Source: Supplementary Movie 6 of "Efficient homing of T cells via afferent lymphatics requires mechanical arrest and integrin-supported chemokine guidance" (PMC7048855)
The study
The authors inject activated mouse CD4 T cells into the lymph vessel that drains into the popliteal lymph node (behind the knee), and test which molecules the cells use once they arrive in the node.

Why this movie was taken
It compares normal T cells with T cells lacking integrins (adhesion receptors). Wild-type cells (wt, green) and cells in which CRISPR/Cas9 removed four integrin genes, Itgb1, Itgb2, Itgb7 and Itgav (4Itg-/-, red), were injected and the explanted node was filmed by two-photon microscopy at 37 °C. Blue is second harmonic signal, which shows collagen. The movie description places the cells in the subcapsular sinus, the space under the node's capsule; the figure legend says only intranodal. Left panel: the cells with their tracks. Right panel: tracks alone, in the same colours. The printed clock runs from 0:00:00 to 0:40:14 (read as h:mm:ss). Scale bar unlabelled in the movie; 50 µm in the matching figure.

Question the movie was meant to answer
How do T cells without these integrins behave over time compared with wild-type T cells in the same node?

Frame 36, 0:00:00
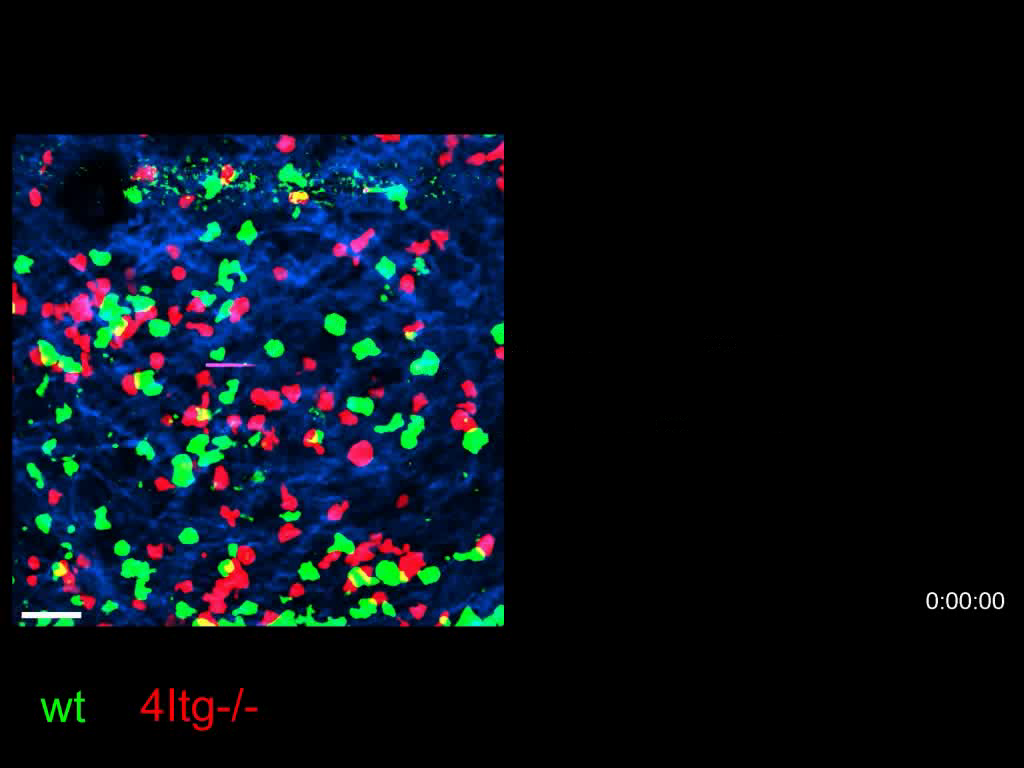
The lymph node receives these activated CD4 T cells through its afferent vessel, which empties into the subcapsular sinus, a lymph-filled space between the collagenous capsule and a cellular floor. From other work, T cells arriving this way can cross the floor into the parenchyma, guided largely by CCR7. Inside the node they crawl by actin-driven shape change, pushing through a dense stromal network. Integrins would link that actin to ligands outside the cell, such as ICAM-1 for LFA-1 or matrix for β1 integrins. Losing β1, β2, β7 and αv should remove nearly all T cell integrins, so the mutants test whether movement here needs that grip or whether cells can manage by squeezing and friction. Wild-type cells in the same node act as the internal control.

At the start, both genotypes have reached the same territory and lie intermingled among collagen fibres, singly and in mixed groups; overlap in the image need not mean contact. Both populations include rounded cells and irregular or elongated ones with short extensions, so loss of integrins has not left the mutants uniformly round. Those extended shapes suggest active cytoskeletons, but with no tracks yet, a single frame cannot show who is migrating, or whether these cells are in the sinus or deeper.

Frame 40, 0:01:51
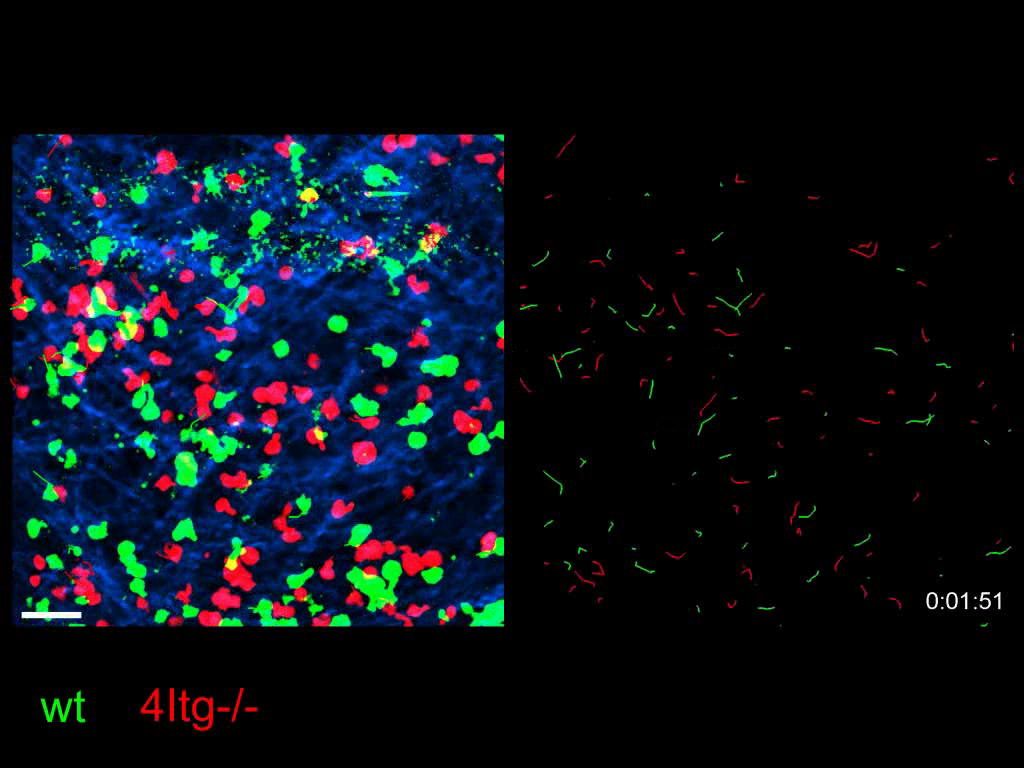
T cells of both genotypes are crawling, so losing four integrin genes has not abolished movement here. Over less than two minutes, the most mobile wild-type and mutant cells each leave tracks of roughly 20 µm, if the bar is 50 µm, or about 10 µm/min. Tracks point in many directions, even among neighbours, which argues against lymph flow carrying everyone along. Some cells of each genotype also elongate, bend or change their lobes within a minute, as expected if actin flow and contraction drive them. Mutants probably get traction by pressing against surrounding cells and fibres, though residual integrin or other adhesion molecules could contribute.

Other cells in both populations stay rounded and nearly fixed; these share a small sideways shift, probably tissue drift, so the shortest tracks are not proof of crawling. The ragged wild-type outlines in the speckled band are scan noise, not fragmentation. It is too early to rank the genotypes by speed or persistence.

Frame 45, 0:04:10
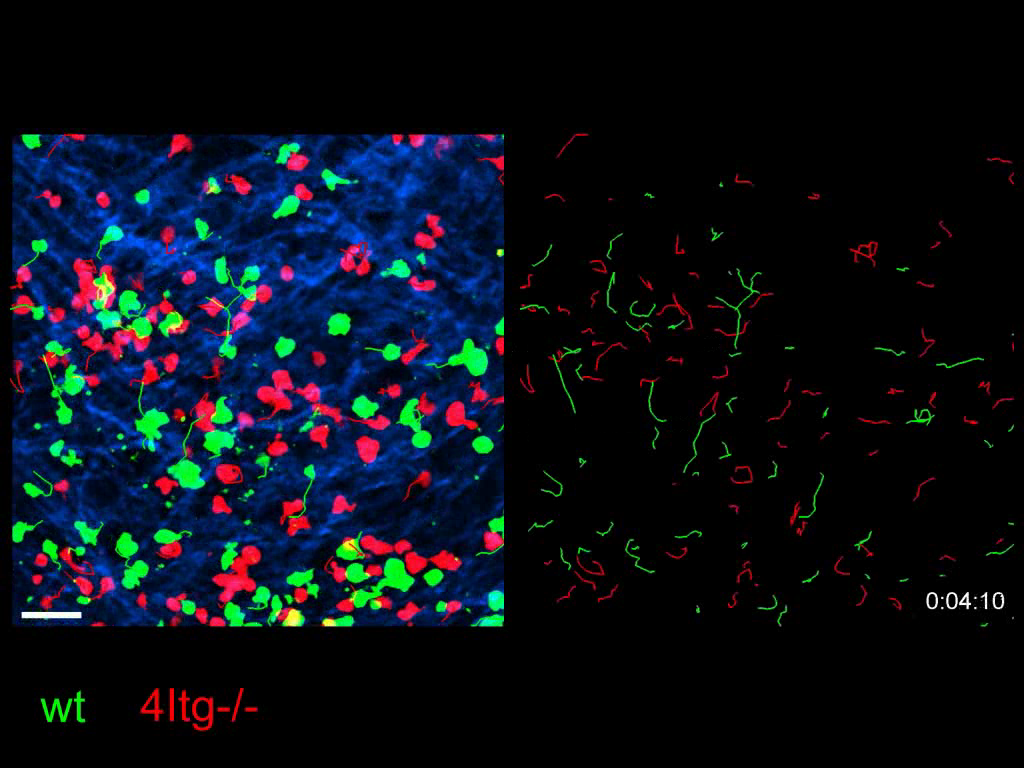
The fastest wild-type T cells are pulling away from the rest, while the typical cell of either genotype has still gone only about 10 µm from its start. Two wild-type cells have covered roughly 45-50 µm, if the bar is 50 µm, and a few more exceed 30 µm on gently curved paths, so they have held about 10 µm/min and their polarity for minutes. They head in different directions, including opposite ones, which again argues against flow.

No mutant track yet extends beyond about 25 µm. Mutants still elongate and change shape, and one in the open area between groups has advanced about 20 µm with a stretched body, but their longer tracks fold back or loop. Probably their actin machinery works, while without integrin grip protrusions slip or fail to stabilise one front.

The difference so far is therefore in the rare long runs and not in the average cell, since most wild-type cells also stay round, parked or double back. Crowding, differences in depth and tracking swaps inside clusters could exaggerate it.

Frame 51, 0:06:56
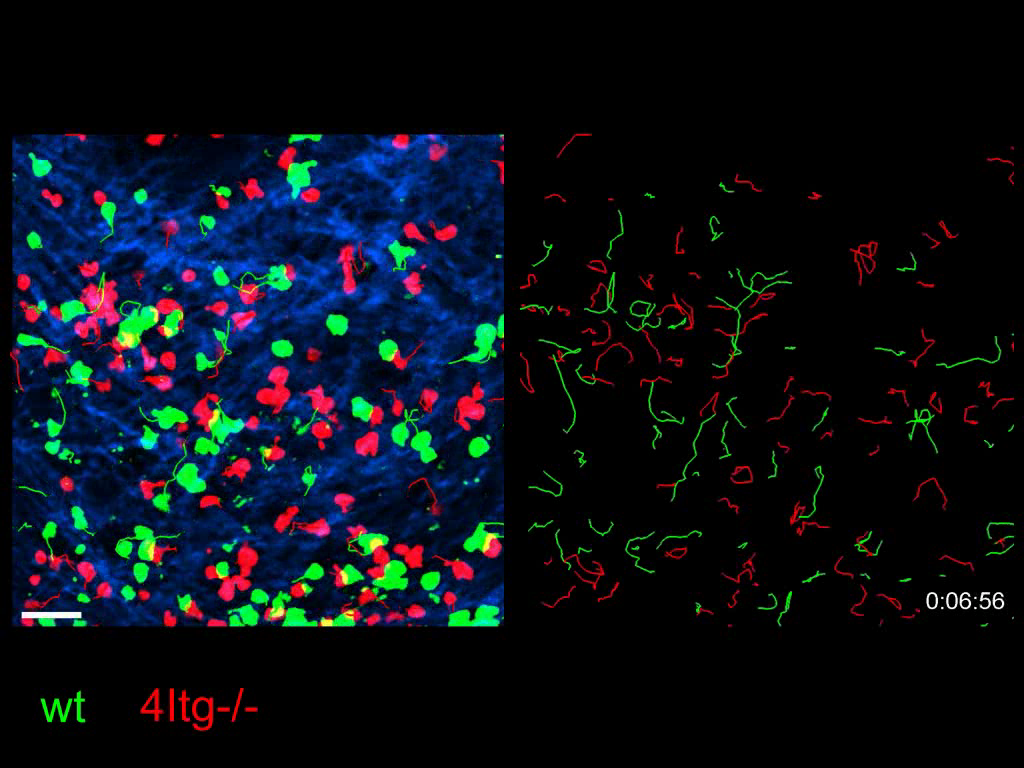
Wild-type T cells are now showing that a run is a phase and not a fixed trait. One that had crossed open ground earlier has stayed parked throughout this interval, while another turned sharply and kept crawling. Two neighbours whose paths had crossed separated and moved off. New wild-type runs of roughly 25-30 µm, if the bar is 50 µm, keep speed near 10 µm/min, but one wild-type cell inside a mixed group merely circled.

Mutants mostly add short, angled segments near where they began, so the difference between genotypes persists. It still isn't absolute: one mutant advanced about 25 µm, and the open-area mutant seen earlier turned sharply and travelled again. Integrin loss probably lowers the chance that a protrusion becomes a lasting front, without disabling the motor. That second mutant dimmed as it travelled, perhaps by moving in depth, so some flat-looking tracks may underestimate migration.

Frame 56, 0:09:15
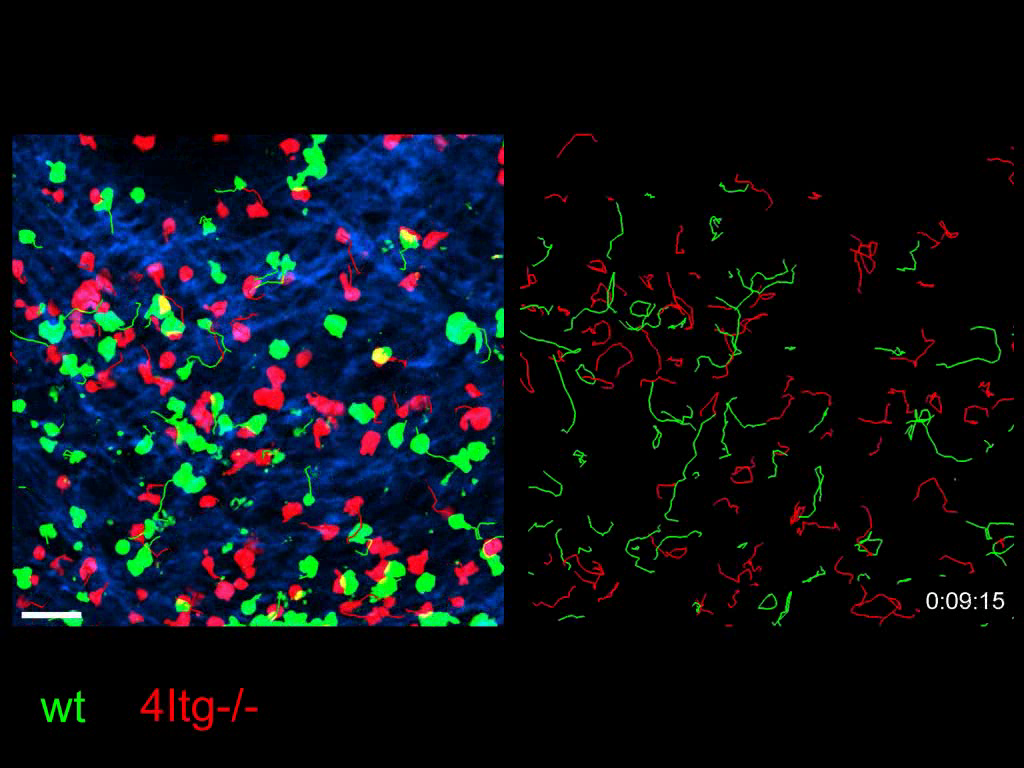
Wild-type T cells keep starting and stopping, and the mutants can start too, but far fewer mutants gain distance. One wild-type cell left its neighbours, ran about 30 µm (if the bar is 50 µm) by about 0:08:19, then halted beside a round wild-type cell. That burst beats the earlier 10 µm/min, so a run is probably a short, fast phase set by polarity and then ended by an obstacle, a contact or loss of the front. Another wild-type cell stretched out of a mixed group before becoming compact again, while two round ones in open tissue stayed put.

A mutant bent into a hook and pulled about 25 µm clear of a crowded site, so squeezing can work without these integrins. The earlier open-area mutant barely advanced, and most mutant tracks grew little.

Collagen signal is also disappearing from one border of the field, although T cells of both genotypes stay bright inside that gap. The fibres have probably left the imaged depth as the tissue shifts, so the gap says nothing about cells digesting matrix.

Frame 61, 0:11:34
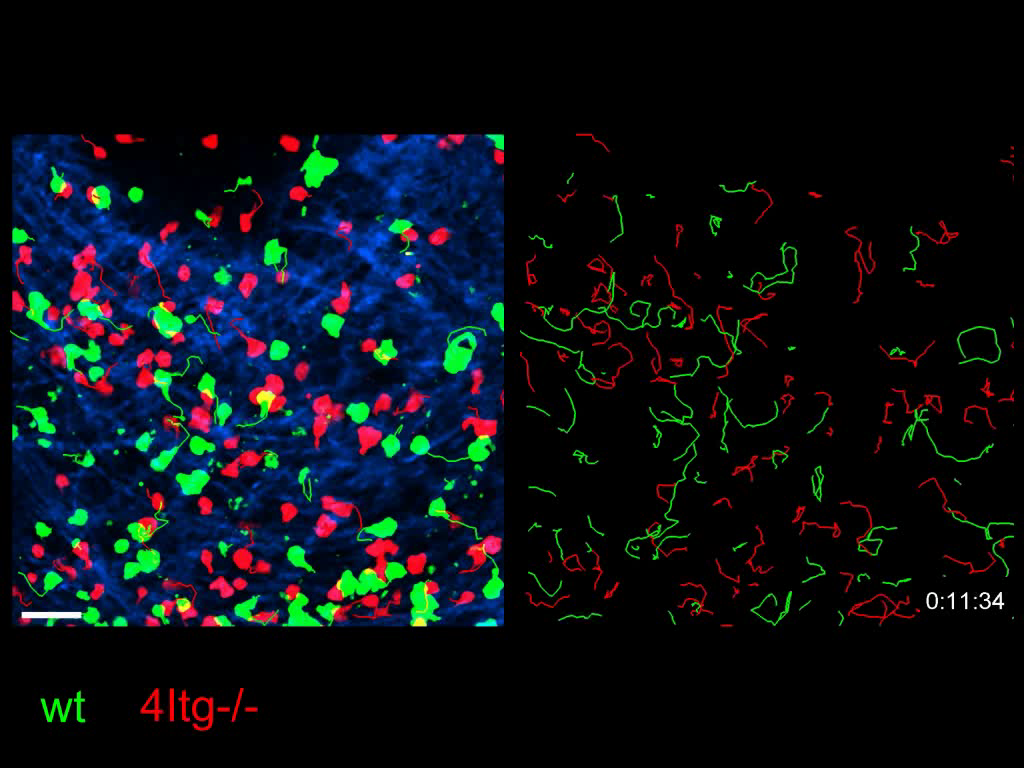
Wild-type T cells are spending much of their motility on turning and reshaping, so integrins permit long runs but do not guarantee them. One large wild-type body bends into a hook and then closes into a ring while its track curls round. It may be wrapping around an unlabelled cell or fibre, or it may be two cells overlapping. Another resolves two prongs into one compact body and shifts on, probably as one front wins and the other retracts. A third advances about 20 µm, if the bar is 50 µm, to overlap mutants in a group. Two neighbouring wild-type cells merge in outline, then separate, so any contact is brief.

Several mutants still travel: one stretches forward with a trailing tail, and another has a fairly straight path of roughly 35 µm. Most stay local.

The collagen-free gap at the border keeps widening, with cells of both genotypes in it. From about 0:09:43 the tracks keep only their latest 10 minutes or so, so track length now shows recent movement, and a short track need not mean a cell that never moved.

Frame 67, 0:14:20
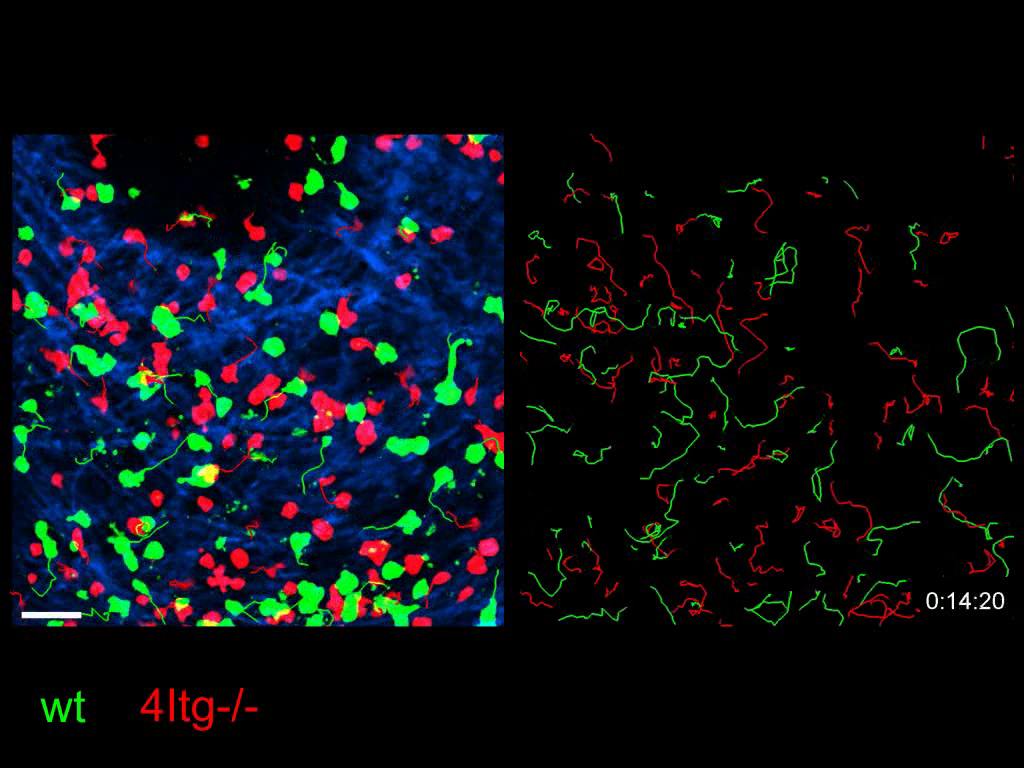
Wild-type T cells now show how a run can stretch the whole body. The cell that had closed into a ring opens into a hook, then a club, as its bulky front advances and draws out a thin tail; by the end it spans roughly 50 µm, if the bar is 50 µm. This favours one cell bent on itself over two overlapping cells. Its rear probably releases slowly, either held by integrins or caught in a narrow gap.

Another wild-type cell passes across two mutants and emerges beyond them, covering much of its roughly 25 µm in the first 80 seconds. The large lobed wild-type body at the collagen-poor edge separates into two cells, probably overlapping neighbours, although division is not excluded.

Mutants keep migrating too: one turns sharply and travels about 30 µm, while another moves up to a wild-type cell and stays overlapped with it. Integrin loss therefore still permits individual runs, though many mutants remain local.

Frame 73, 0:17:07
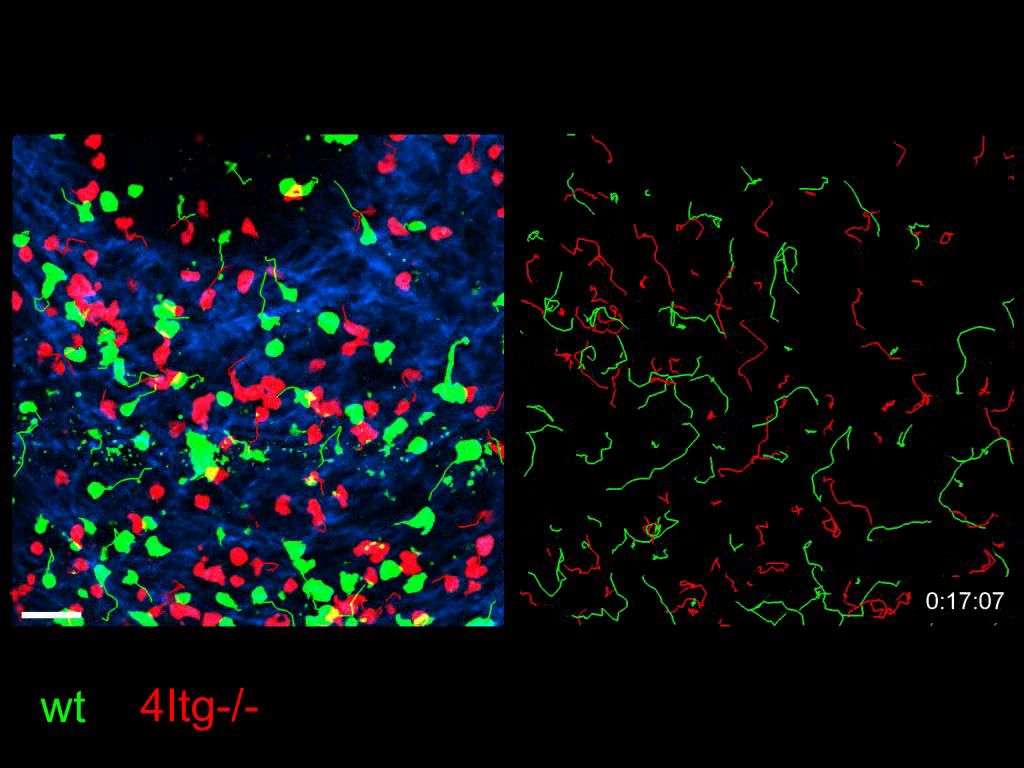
Wild-type T cells show that a polarised shape does not guarantee movement. The cell that drew out a long tail has kept its bulky front and thin rear for nearly three minutes with almost no advance. Its rear is therefore not just releasing slowly, as I suggested. It may be anchored by integrins or caught in a gap, or the front may have stopped pulling.

Elsewhere, a wild-type cell at the collagen-poor edge crawls about 25-30 µm, if the bar is 50 µm, in among the fibres, trailing a tapered rear. Three compact wild-type cells in the collagen-rich area hardly move.

The wild-type cell overlapping a mutant loses its side tail, becomes compact, then extends in a new direction while part of the overlap remains. It has probably rebuilt its front; the ragged outline at the end is scan noise.

Mutants still reshape: one turns sharply and stretches into a mutant group. Crowding there obscures its boundary, but its turn again argues for an intact actin motor without integrin grip.

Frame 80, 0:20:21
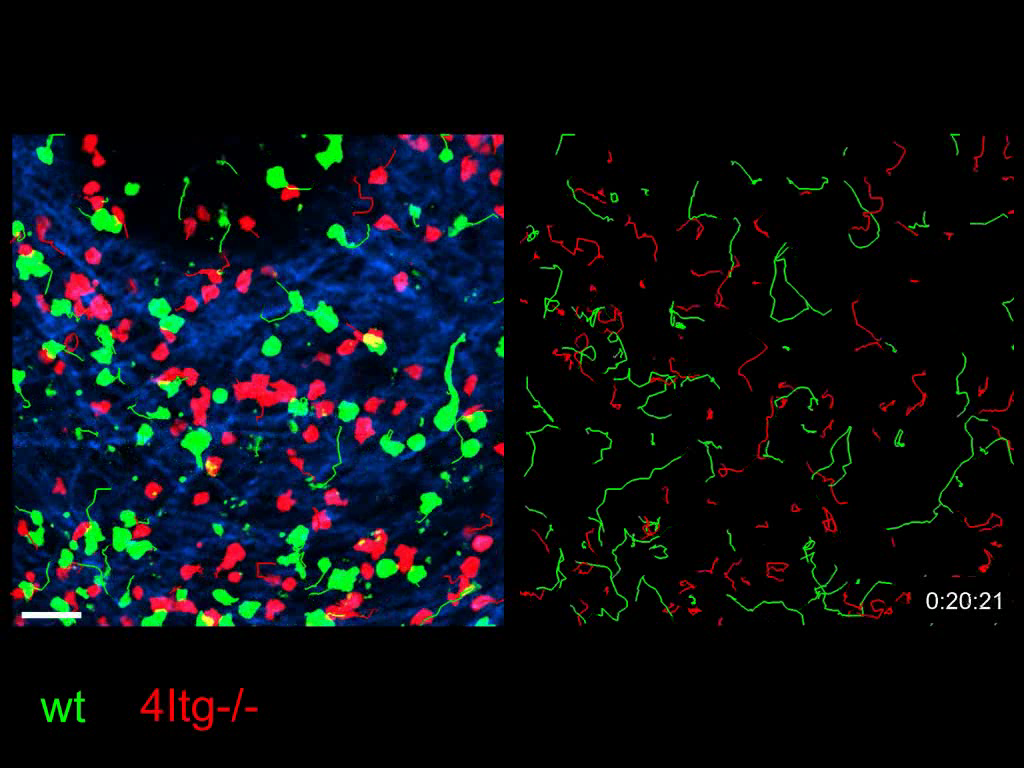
Wild-type T cells now show a front advancing while the rear holds. The long-tailed cell that had stalled pushes its bulky front about 20-25 µm onward, if the bar is 50 µm, while its tail tip stays almost in place, so the body stretches to perhaps 80 µm. The front had therefore paused, not failed, and the rear is the part being held, probably by integrins or a narrow gap. Overlap with a neighbour may exaggerate the length.

Two other wild-type cells converge on a round wild-type neighbour that stays put. One crawls straight up to it and merges with its outline; the other, after a sharp turn, touches the first cell and then becomes compact, as if contact interrupted its run. A third crawls roughly 30-35 µm into a mixed group, again near 10 µm/min. The wild-type cell overlapping a mutant keeps a round head and tapered tail but stays parked, so polarity and travel again come apart.

Mutants still shift and change outline, but the central cluster stays together and most nearby mutants gain little distance. This fits working actin with poorly sustained traction, although crowding hides individual cells.

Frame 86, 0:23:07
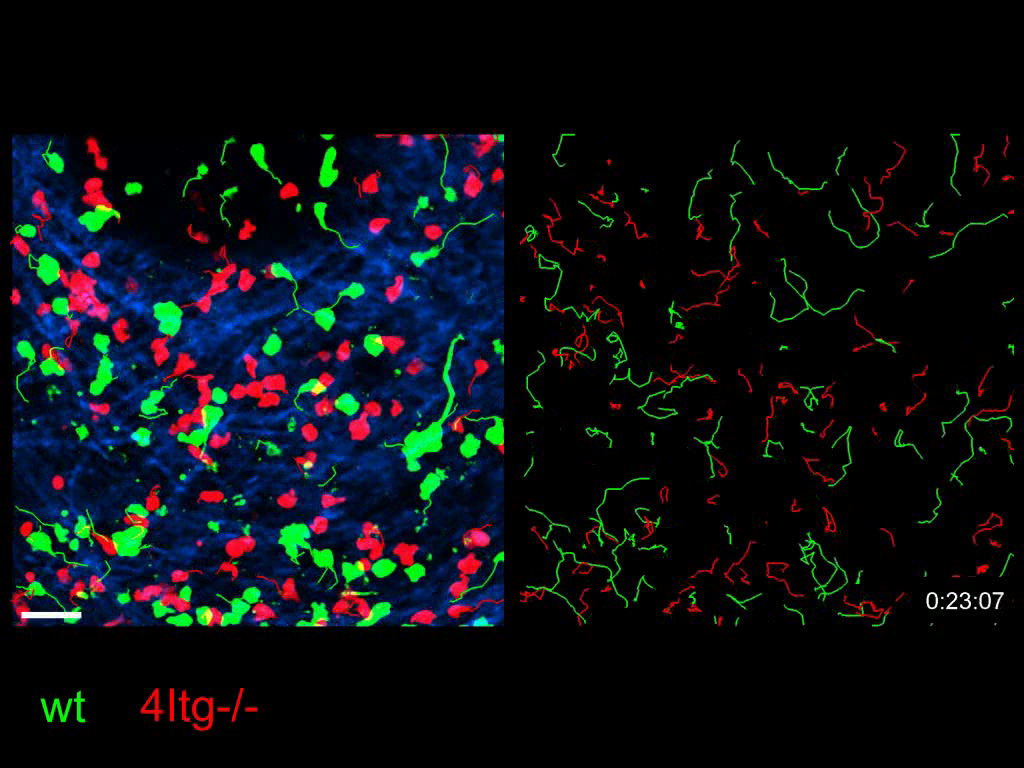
Wild-type T cells show that contact can be a pause rather than the end of a run. The two cells that had converged on the round wild-type neighbour both move off while the round cell stays put: one emerges from its outline and crawls about 30 µm beyond it, if the bar is 50 µm, and the other heads about 25 µm back toward the collagen-free gap. Overlap leaves the first cell's identity slightly uncertain. Another crosses roughly 40 µm from the collagen-poor edge into the fibres, near 15 µm/min, so fast bursts continue.

The long-tailed cell pushes its front into another wild-type cell, and their outlines merge while the tail tip still holds. The combined shape spans nearly 100 µm, but part of that is the neighbour. Such lasting retention fits strong adhesion or entrapment.

Among the mutants, the central cluster loosens into separate cells, so it was probably crowding and not firm cohesion. One mutant stretches along its path near the collagen border, but most gain little ground. The long-lived overlap between a wild-type cell and a mutant shrinks as the mutant protrudes to one side.

